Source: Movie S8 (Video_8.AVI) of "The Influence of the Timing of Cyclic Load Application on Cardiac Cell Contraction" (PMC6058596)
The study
The authors culture neonatal rat cardiomyocytes on a soft polyacrylamide gel bonded to a stretchable PDMS chamber, pace them electrically, apply cyclic uniaxial stretch at set times relative to the pacing pulse, and monitor beating.

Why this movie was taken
It is a demonstration of the setup, imaging calcium and substrate deformation at the same time. Left panel: 0.2 µm far-red fluorescent beads embedded in the gel, whose displacement reports deformation of the substrate. Right panel: the calcium indicator GCaMP5, delivered by adenovirus (brighter when calcium rises). The two channels were recorded simultaneously on a spinning disc confocal with a 40x objective at 25°C. Cells are electrically paced (1 Hz in the paper's experiments); mechanical stretch is initiated at t = 2.52 s. The printed clock runs from 0.00 to 5.37 s over 180 frames, about 0.03 s apart. The length of the scale bar is not given in the text available.

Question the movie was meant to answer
Can calcium signals and bead displacements be followed together in a paced cell, before and after stretching starts, and what do they look like?

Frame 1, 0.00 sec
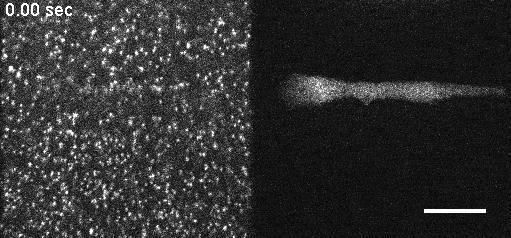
A single neonatal rat cardiomyocyte lies on a soft gel, elongated into a spindle with one broad end, a long tapering arm and a small lateral protrusion. In cardiomyocytes generally, each pacing pulse depolarises the membrane, L-type channels admit calcium, and this triggers further release from the sarcoplasmic reticulum through ryanodine receptors. Calcium binds troponin C, the myofibrils shorten, and SERCA and the sodium-calcium exchanger then clear the calcium so the cell relaxes. GCaMP5 reports that calcium, with a lag from its own binding kinetics, while the beads report how far the cell's adhesions drag the gel. Stretching the chamber from 2.52 s will load the cell from outside, so the beads will then carry both the cell's pull and the imposed strain.

At this moment GCaMP5 is clearly visible along the whole cell, strongest in the broad end. That end is probably thicker or richer in indicator, so its brightness need not mean higher calcium. One frame cannot separate resting calcium from part of a transient, and no sarcomere striations are resolved to show contraction. The beads are scattered through the gel as discrete points, but without a relaxed reference their positions do not yet reveal any traction.

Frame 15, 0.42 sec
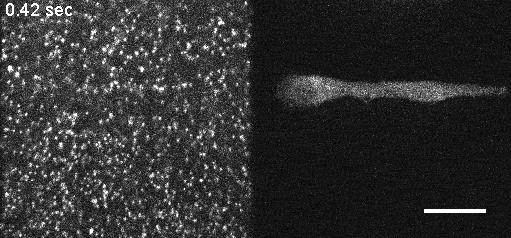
The cardiomyocyte finishes relaxing from one beat and then starts another. GCaMP5 dims steadily along the whole cell to a low at 0.36-0.39 s, probably as SERCA and the sodium-calcium exchanger remove calcium, with the indicator's slow unbinding stretching the tail. So the first frame caught the decline of an earlier transient, not rest.

The gel confirms this mechanically. At 0.00 s the beads under both arms are still pulled toward the middle of the cell, by roughly 1% of its length, and they glide back outward until about 0.36 s while the blunt tip creeps out with them. Beads away from the cell hardly move, so this is the cell's own traction being released.

At 0.42 s GCaMP5 jumps in the broad end, shaft and tapering arm within one 0.03 s step, and no wavefront crosses the cell. That favours a pacing-triggered action potential opening L-type channels and ryanodine receptors nearly everywhere at once, although the pulse itself is not marked. The beads are still at rest, so calcium leads force by at least a frame.

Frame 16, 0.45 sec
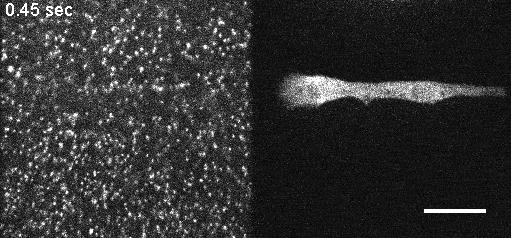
The cardiomyocyte is still on the steep upstroke of its transient, and it has begun to pull on the gel. In one 0.03 s step GCaMP5 brightens strongly in the broad end, shaft and tapering arm together. Calcium is probably still pouring from the sarcoplasmic reticulum faster than SERCA and the exchanger remove it, although GCaMP5's binding lag means some of this rise may report calcium released a frame earlier. The near-simultaneous rise again favours release triggered throughout the cell over a spreading wave.

The beads under both arms now shift toward the middle of the cell, by up to about 1% of its length, while beads farther away stay put. This is the onset of traction, one frame after the calcium rise: troponin C has bound enough calcium for crossbridges to load the adhesions. The cell's own tips have barely moved, so the beads report this first pull more clearly than the outline does.

Faint, dimmer patches stand out in the broad end and the distal swelling. They may be nuclei, where calcium arrives late, but no nuclear marker confirms this.

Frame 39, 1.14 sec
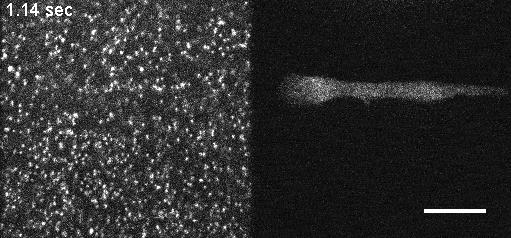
The cardiomyocyte completes a contraction and most of its relaxation, with calcium leading the mechanics. GCaMP5 reaches a plateau at about 0.51-0.60 s. The beads under the two arms keep converging until about 0.60-0.66 s, when each side has been dragged inward by roughly 2-3% of the cell's length and the cell itself is about 7% shorter than at rest. So the adhesions hold and the gel carries the load as traction.

Calcium is halfway down by about 0.78 s, but the bead displacement is not halved until about 0.9 s, as expected if crossbridges keep cycling while troponin C gives up its calcium. By 1.14 s about a fifth of the traction displacement remains, so the cell is nearly but not fully relaxed. The slow decay probably combines SERCA and exchanger work, slowed at 25°C, with indicator unbinding.

The dim patch in the broad end fills in by about 0.51 s, fitting a nucleus: in neonatal mouse myocytes nuclear transients rise and decay more slowly than cytoplasmic ones (PMC4405540). The region beside the shaft looks brightest through the decline, but it is also brightest between beats, so thickness or extra indicator explains that equally well.

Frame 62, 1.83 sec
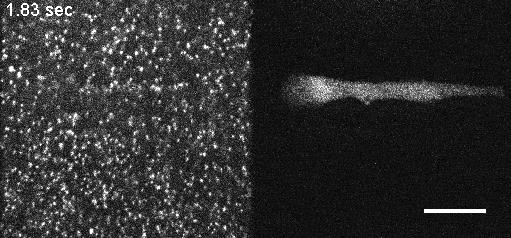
The cardiomyocyte runs a second full beat before any stretch is imposed, almost a copy of the first. Calcium and traction both reach rest at about 1.35-1.38 s, and GCaMP5 starts up along the whole cell at 1.41 s, 0.99 s after the previous upstroke. 1 Hz pacing is probably setting this rhythm, although regular spontaneous beating could look the same.

The beads are still at rest at 1.41 s, begin to converge at 1.44 s and peak near 1.62 s at the same displacement as in the first beat, while GCaMP5 has already started to fall. At 1.83 s more than half of that displacement remains, matching the earlier lag of mechanics behind calcium. Peak shortening of the cell is again about 7%.

Beads under the broad end and under the tapering arm move toward each other by similar amounts, while beads near the middle, close to the level of the lateral protrusion, hardly shift. The cell therefore pulls as a contractile dipole, its two ends loading the gel in opposite directions. The broad end next to the shaft stays brightest throughout, as it is at rest.

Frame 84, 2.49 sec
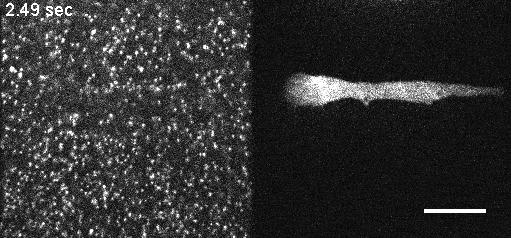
The cardiomyocyte finishes relaxing and fires a third beat just before the stretch begins. GCaMP5 falls smoothly along the whole cell to a low near 2.34-2.37 s, and the beads recoil fully to their resting positions by about 2.28 s. GCaMP5 starts up at 2.40 s, again 0.99 s after the last upstroke. Intervals this regular strengthen the case for capture by the 1 Hz pacing, though no pulse marker excludes regular spontaneous beating.

The contraction is already well developed by 2.49 s. The beads under both arms have converged to about 80% of the peak displacement of the two earlier beats, the same as those beats reached at this delay, and the cell is about 5% shorter than at rest. The stretch due at 2.52 s should therefore catch the cell late in the rise of contraction, with calcium near its peak and many crossbridges attached, rather than at the very start.

The dim patch in the broad end is visible at 2.43 s and largely filled by 2.49 s, repeating the presumed nuclear delay. Beads away from the cell keep their places, so no imposed strain is present yet. These beats provide the unstretched baseline.

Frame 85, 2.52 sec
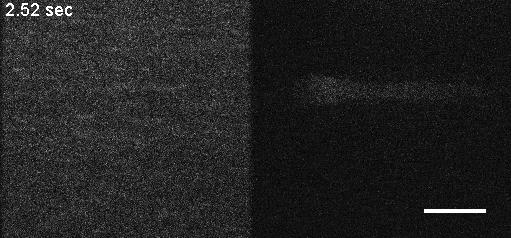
The stretch now reaches the gel, and the cardiomyocyte is loaded from outside about 0.1 s into its third transient, while calcium should still be high. GCaMP5 drops sharply along the whole cell in one 0.03 s step, but the beads, which do not sense calcium, fade and smear at the same moment. The shared loss therefore points to the substrate moving during the exposure and probably leaving the confocal plane, not to calcium being cleared. Clearance in the earlier beats took most of a second, far too slow for this drop.

Faint bead streaks run roughly along the cell's long axis, suggesting strain in that direction, and what remains of the broad end seems displaced toward the tapering arm. Both are tentative in such a blurred frame. The cell's length, and so any lengthening of its sarcomeres, cannot be read here, nor can any stretch-evoked calcium change. Whether the transient continues normally under load must be judged once focus returns.

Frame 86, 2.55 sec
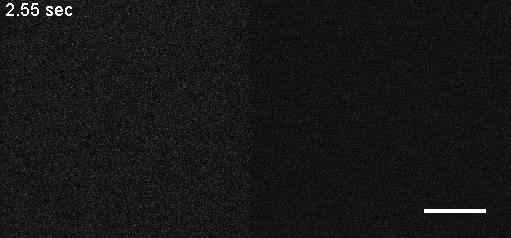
The cardiomyocyte is probably near the peak of its third transient, with calcium high and contraction close to its maximum, as the earlier beats were at this delay, while the gel moves beneath it; neither can be observed now. GCaMP5 falls to background along the whole cell, and the beads vanish with it. Calcium clearance cannot explain this: even at the lows of earlier beats, GCaMP5 kept the cell visible, and the beads do not report calcium. The joint loss strengthens the earlier reading that the stretched membrane has carried cell and gel out of the thin confocal plane, although a brief loss of illumination or detection would look the same.

A cell detaching or dying is also a poor explanation, since the beads embedded in the gel would remain. In other cardiomyocyte work, stretch raises troponin C's affinity for calcium and also raises ryanodine receptor opening (PMC8152234), but this frame can test neither. The gap in both signals therefore says nothing about the cell's response to load.

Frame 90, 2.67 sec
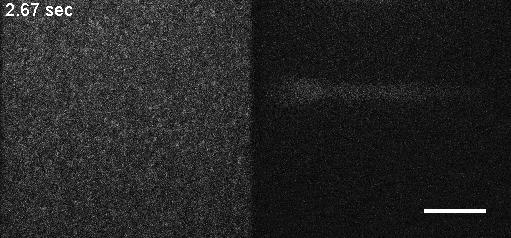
The cardiomyocyte has survived the onset of stretch still attached to the gel, and is probably about 0.25 s into its third transient, when earlier beats showed calcium starting to fall while the cell stayed shortened. Both signals are absent through 2.61 s. The bead layer then returns as an even haze at 2.64 s, and by 2.67 s GCaMP5 outlines the broad end, shaft and tapering arm faintly, while the beads are still not resolved as points. This blurred, stepwise return favours gel and cell moving back toward the focal plane over the illumination gap I had left open, since restored light alone would give sharp beads at once.

The cell reappears shifted toward its broad end by roughly 7% of its length compared with just before the stretch, so the membrane has also carried it sideways along its long axis. That is transport, not contraction or lengthening. The GCaMP5 rise cannot be read as new calcium release while focus is returning. The broad end is again brightest, as in the unloaded beats, but the blur hides the tips, so neither the cell's length nor the strain in the gel can be measured yet.

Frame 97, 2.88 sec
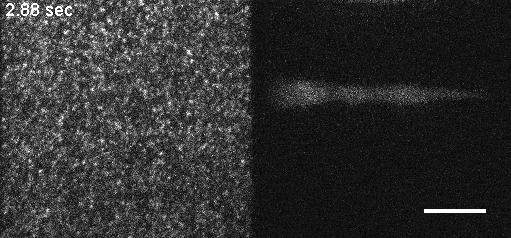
The gel and cardiomyocyte are still settling back toward the focal plane, while the third transient is probably declining out of view. Beads emerge from haze and become discrete by 2.88 s, more clearly toward one edge of the field, as expected if the gel is slightly tilted.

The bead pattern is shifted bodily toward the broad end, but from about 2.82 s its spacing along the cell's axis is already within about half a percent of the spacing of the unstretched gel. So by now most of the strain has probably been released, and the stretch acted as a short pulse hidden in the gap. The beads under the two arms are still drawn toward each other, about as far as in the unloaded beats at this delay. The cell is therefore still adhered and still contracted, and its decline in force does not look grossly altered, although blur makes this approximate.

GCaMP5 brightens along the cell after about 2.70 s, when the earlier beats had calcium falling. Because the beads sharpen in parallel, refocusing is the simplest cause, although a prolonged or stretch-enhanced transient could be hidden beneath it. The broad end and the distal swelling are now brightest, which could reflect nuclei or simply thicker regions.

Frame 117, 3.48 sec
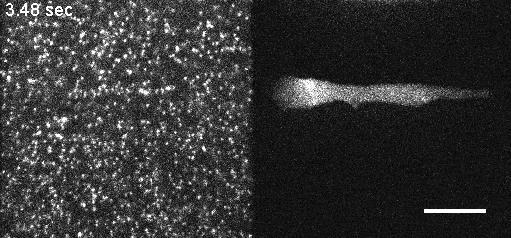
The cardiomyocyte relaxes on time after the stretch and fires a fourth beat with the rhythm intact. The beads under the two arms recoil outward from 2.97 s and reach rest by about 3.33 s, the same course as in the unloaded beats. GCaMP5 falls over the same period to a low around 3.2-3.35 s, probably through SERCA and the exchanger, but part of this fall comes in single-frame steps as the beads snap into sharper focus, so the recoil is the safer evidence of relaxation.

Between beats the bead spacing along the cell is back to its pre-stretch value, and the whole field simply sits about 5% of a cell length toward the broad end. The gel therefore keeps no lasting strain.

GCaMP5 starts up at 3.39 s, 0.99 s after the last upstroke, consistent with continued pacing capture, and a dim patch in the broad end fills by 3.48 s. Traction begins at 3.42 s and by 3.48 s matches the unstretched beats at the same delay, so one stretch has not visibly weakened or strengthened the next contraction. GCaMP5 is dimmer than before at both its low and its rise, by about a third, while the beads are sharper. A focal plane lying deeper than the cell explains that better than less calcium.

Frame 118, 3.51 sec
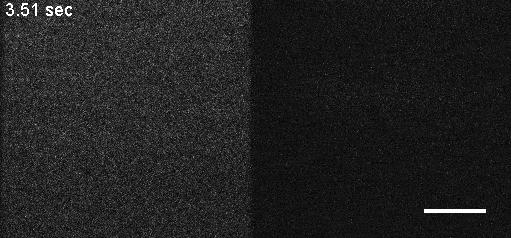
The second stretch now loads the cardiomyocyte, about 0.12 s into its fourth transient. Calcium is probably near its peak, and one frame ago the traction had already reached about 80% of the peak seen in unstretched beats, so the load again arrives late in the rise of contraction. GCaMP5 falls from strong to background along the whole cell in one 0.03 s step, and the beads vanish too, leaving only diffuse haze. Clearance by SERCA and the exchanger took most of a second in earlier beats, so this is again most simply the gel carrying the cell out of the confocal plane.

The first stretch blurred the field at 2.52 s, 0.99 s earlier and at the same delay after its upstroke. This repeat supports a cyclic load near 1 Hz that stays in step with the beat, and makes a chance loss of illumination less likely. The beads far from the cell had not moved sideways at 3.48 s, so the shortening seen then was the cell's own rather than substrate motion. Force and calcium under load remain hidden.

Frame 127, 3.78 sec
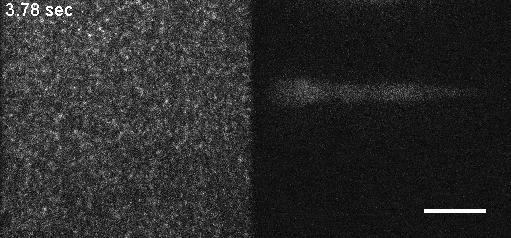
The cardiomyocyte is probably relaxing from its fourth beat, about 0.4 s after the upstroke, while the gel carries it back toward the focal plane. Both signals stay lost through 3.60 s. By 3.66 s GCaMP5 shows the broad end, shaft and tapering arm again, although the beads are still haze, and bead clusters emerge only from 3.69 to 3.78 s. The cell lies above the beads, so the returning focal plane probably meets it first.

The gel also slides along the cell's axis. At 3.69 s the beads and cell sit farther toward the broad end than they did before this stretch, and by 3.78 s the beads have moved back by roughly 2% of a cell length. Once beads can be matched, at about 3.72 s, their axial spacing is close to rest, so little strain remains. The beads under the arms appear still drawn inward by about as much as in unloaded beats at this delay, though the blur makes this tentative.

This return takes about as long as after the first stretch, and the beads again sharpen first toward one edge, supporting a repeatable excursion rather than damage or detachment. GCaMP5 stays nearly level as the beads sharpen: falling calcium could be offset by improving focus, but a prolonged transient would look similar.

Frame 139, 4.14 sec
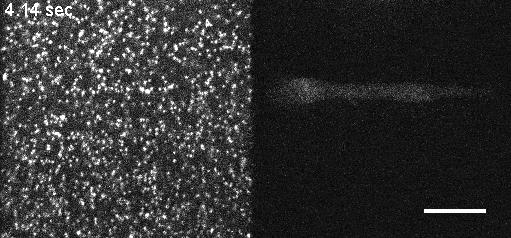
The cardiomyocyte relaxes from its fourth beat as the gel settles, on nearly the same schedule as its unstretched beats. The beads under the two arms move apart steadily, and between 3.96 and 4.14 s more than half of their remaining inward displacement is released, while the rest of the field holds position. At matched delays after the upstroke the displacement agrees with the unloaded beats, so from about 0.4 s onward the stretch has not visibly slowed or hastened the fall in force.

GCaMP5 brightens along the whole cell until about 3.96-3.99 s, roughly 0.6 s after the upstroke, when unloaded beats were already declining. The beads sharpen over the same period, so refocusing probably causes this rise, though stretch-evoked release is not excluded. From 4.02 s GCaMP5 dims in the broad end, shaft and tapering arm, but much of the drop comes in single-frame steps, up to a third at once, exactly as the beads step into sharper focus. SERCA and exchanger clearance is therefore probable from the mechanical relaxation rather than shown by this dimming.

The broad end beside the shaft stays brightest, as it does at rest, so that does not by itself mark a slowly clearing nucleus.

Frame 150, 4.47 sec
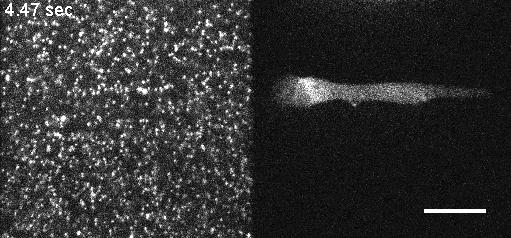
The cardiomyocyte finishes relaxing from its second stretched beat, then fires a fifth on schedule. The beads under the arms reach rest by about 4.29 s, and GCaMP5 settles to a low at about 4.2-4.35 s while the beads stay sharp, so calcium too has been cleared before the next beat. Any prolongation by stretch is too small to prevent recovery.

At 4.38 s GCaMP5 jumps in the broad end, shaft and tapering arm together, 0.99 s after the last upstroke. Two stretches have therefore not visibly disrupted the rhythm or the cell-wide, probably sarcoplasmic reticulum, release. The dimmer area in the broad end at 4.41 s fills by 4.47 s, again fitting delayed nuclear calcium entry.

The contraction follows the same course as before any stretch. Both tips draw in by 4.47 s, and the beads under the two arms have converged to about 80% of the peak of the unstretched beats, exactly as those beats had at this delay. Beads away from the cell have not moved along it, so this is the cell's own pull. GCaMP5 is again dimmer at both low and rise, while its relative rise is undiminished, which fits focus lying below the cell better than weaker release.

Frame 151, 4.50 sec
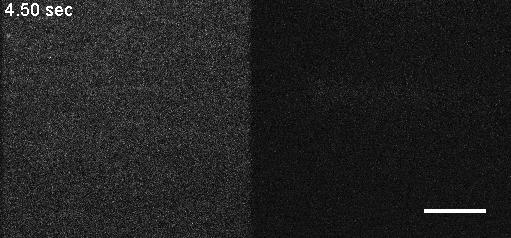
The third stretch loads the cardiomyocyte about 0.12 s into its fifth transient, so calcium is probably near its peak and the myofibrils, already at about 80% of their usual traction one frame ago, are pulling against the imposed strain. GCaMP5 collapses along the whole cell in one 0.03 s step, far faster than SERCA and the exchanger cleared calcium in the unloaded beats. The embedded beads dissolve into haze at the same moment, so the gel has most simply carried the cell out of the confocal plane again.

This loss comes 0.99 s after the second. Three losses at the same delay after an upstroke strengthen the case that stretch and beat stay locked near 1 Hz. A very faint GCaMP5 trace remains along the cell's former position, which argues against detachment or a complete loss of illumination, but it is too weak to measure length, strain or any stretch-evoked calcium change.

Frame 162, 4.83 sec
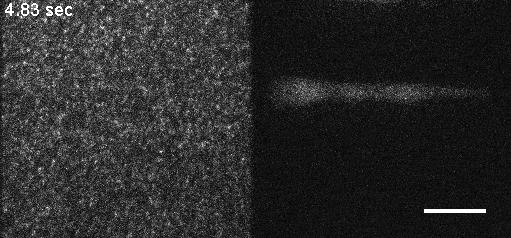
The gel carries the cardiomyocyte back toward the focal plane as its fifth transient probably declines, about 0.4 s after the upstroke. Both signals are lost at 4.56 s. Bead haze and a faint GCaMP5 trace return by 4.62 s, the cell outline by 4.68 s and bead points from 4.71 s, the same sequence as after the earlier stretches.

Between 4.71 and 4.83 s the bead field slides along the cell's long axis toward the tapering tip, by about 3% of the cell's length, most of it before 4.77 s. The cell shifts in the same direction, so it is probably still adhered and riding the substrate. This shared shift is not contraction. The bead spacing along the axis is already close to that of the unstretched gel, so it is not strain either, but the gel returning bodily after a stretch that has largely been released.

On top of that shift, the beads under the two arms still sit drawn inward by somewhat less than in unloaded beats at this delay, though the blur is too strong to trust the difference. GCaMP5 brightens as the beads sharpen, so refocusing remains the simplest cause, although stretch-evoked release could be hidden beneath it.

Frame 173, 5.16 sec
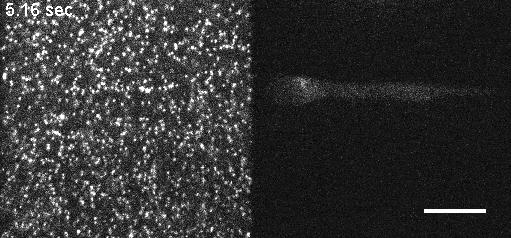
The cardiomyocyte relaxes from its fifth beat as the gel settles, repeating the course of the two earlier stretched beats. The beads under the two arms recoil outward and by 5.16 s are almost back at rest, while the rest of the field holds still. This traction release keeps pace with the unloaded beats, so three stretches have neither detached the cell nor clearly delayed its relaxation.

GCaMP5 brightens along the whole cell until about 4.95 s, roughly 0.55 s after the upstroke. The beads sharpen alongside it, so this late peak probably reflects refocusing more than new release. GCaMP5 then falls in the broad end, shaft and tapering arm together to 5.16 s. Part of that fall comes in steps as the beads sharpen further and focus drops below the cell, but the recoil makes SERCA and exchanger clearance the probable cause of the rest.

The broad end beside the shaft keeps a compact brighter spot at 5.16 s. A bright streak was already in this place at the start of the two preceding beats, so it is more likely a thicker or indicator-rich perinuclear region than calcium lingering in a nucleus. The lateral protrusion reappears with its earlier shape, and the tapering tip reaches slightly further, as the cell lengthens.

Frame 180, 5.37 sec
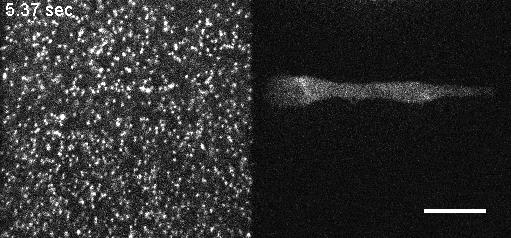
The cardiomyocyte reaches its calcium low at about 5.28-5.31 s and then fires a sixth beat. GCaMP5 is barely above that low at 5.34 s, then jumps in the broad end, shaft and tapering arm together within one 0.03 s step. The beads stay sharp and in place, so refocusing cannot explain the jump; release throughout the cell, probably from the sarcoplasmic reticulum, does. It comes about 1 s after the previous upstroke, so three stretches have not visibly broken the rhythm, although the unmarked pacing pulse still leaves capture inferred.

Neither tip has clearly drawn in and the beads show no inward pull, as expected if force lags calcium. The outer part of the broad end is still dimmer than the region beside the shaft, but this does not isolate a nucleus.

The movie ends before another stretch, so it shows that calcium and gel can be followed together between stretches, while focus loss hides the calcium and contraction responses at peak load.

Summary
In a cardiomyocyte, a pacing pulse opens L-type channels, and this triggers calcium release from the sarcoplasmic reticulum. Calcium on troponin C lets myofibrils shorten, and SERCA and the sodium-calcium exchanger then clear it. This cell starts on the tail of one beat, then fires six more exactly 0.99 s apart, with upstrokes at 0.42, 1.41, 2.40, 3.39, 4.38 and 5.37 s. Each rises along the whole cell within about 0.1 s, favouring triggered release over a travelling wave. In unloaded beats (0.42-2.49 s) the beads under both arms begin to converge one frame after calcium rises. They peak about 0.2 s after the upstroke, when the cell is about 7% shorter, and they recoil more slowly than calcium falls. Stretches begin at 2.52, 3.51 and 4.50 s, each 0.12 s after an upstroke, when traction has reached about 80% of its peak. GCaMP5 and beads are lost together each time, most simply because the gel leaves the focal plane, and return over 0.2-0.4 s. Relaxation then follows the unloaded course, and the next beats pull as hard as before.

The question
The movie answers it mostly yes, except during the stretch itself. Before stretch (0.00-2.49 s), both signals can be followed frame by frame. GCaMP5 shows whole-cell transients, and beads under each arm move inward by roughly 2-3% of the cell's length while distant beads stay still. After stretching starts, traction can be followed again from about 0.4 s after each upstroke, through full recoil and into the next contraction (2.82-3.48, 3.81-4.47 and 4.83-5.37 s). At matched times it agrees with the unstretched beats. Calcium is harder to compare, because GCaMP5 brightness changes with focus after each stretch. At stretch onset both signals vanish (2.55-2.61, 3.51-3.60, 4.53-4.59 s), so peak calcium, force and gel strain under load are hidden. Once beads can be matched again, the gel is close to its resting length.

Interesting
First, part of the broad end stays dim at several upstrokes (0.45, 2.43, 3.39, 4.41 s) and fills within about 0.1 s. Delayed nuclear calcium could explain this; in neonatal mouse myocytes nuclear transients are slower than cytoplasmic ones (PMC4405540). The neighbouring region that looks brightest during decay is also brightest at rest, so it does not show slow clearance. Confidence is moderate; a nuclear dye and nucleus-targeted GCaMP would test it.

Second, the two arms pull the gel in opposite directions by similar amounts, about a nearly stationary middle close to the level of the lateral protrusion (0.60-0.66, 1.56-1.62 s). The cell may balance its pull between two ends despite their unequal shapes. Confidence is high for the motion and moderate for the force balance; traction force microscopy with the gel's stiffness would test it.

Third, each stretch leaves the gel and cell sitting about 5-6% of a cell length toward the broad end, yet bead spacing along the cell returns to its pre-stretch value within about 0.1%. So the load is a short pulse that leaves no measurable axial strain, and the sarcomeres are probably not held at a longer length between beats. Confidence is high for the gel. Whether the pulse changes calcium or force while it lasts is unknown, and imaging that tracks focus through the stretch would show it.

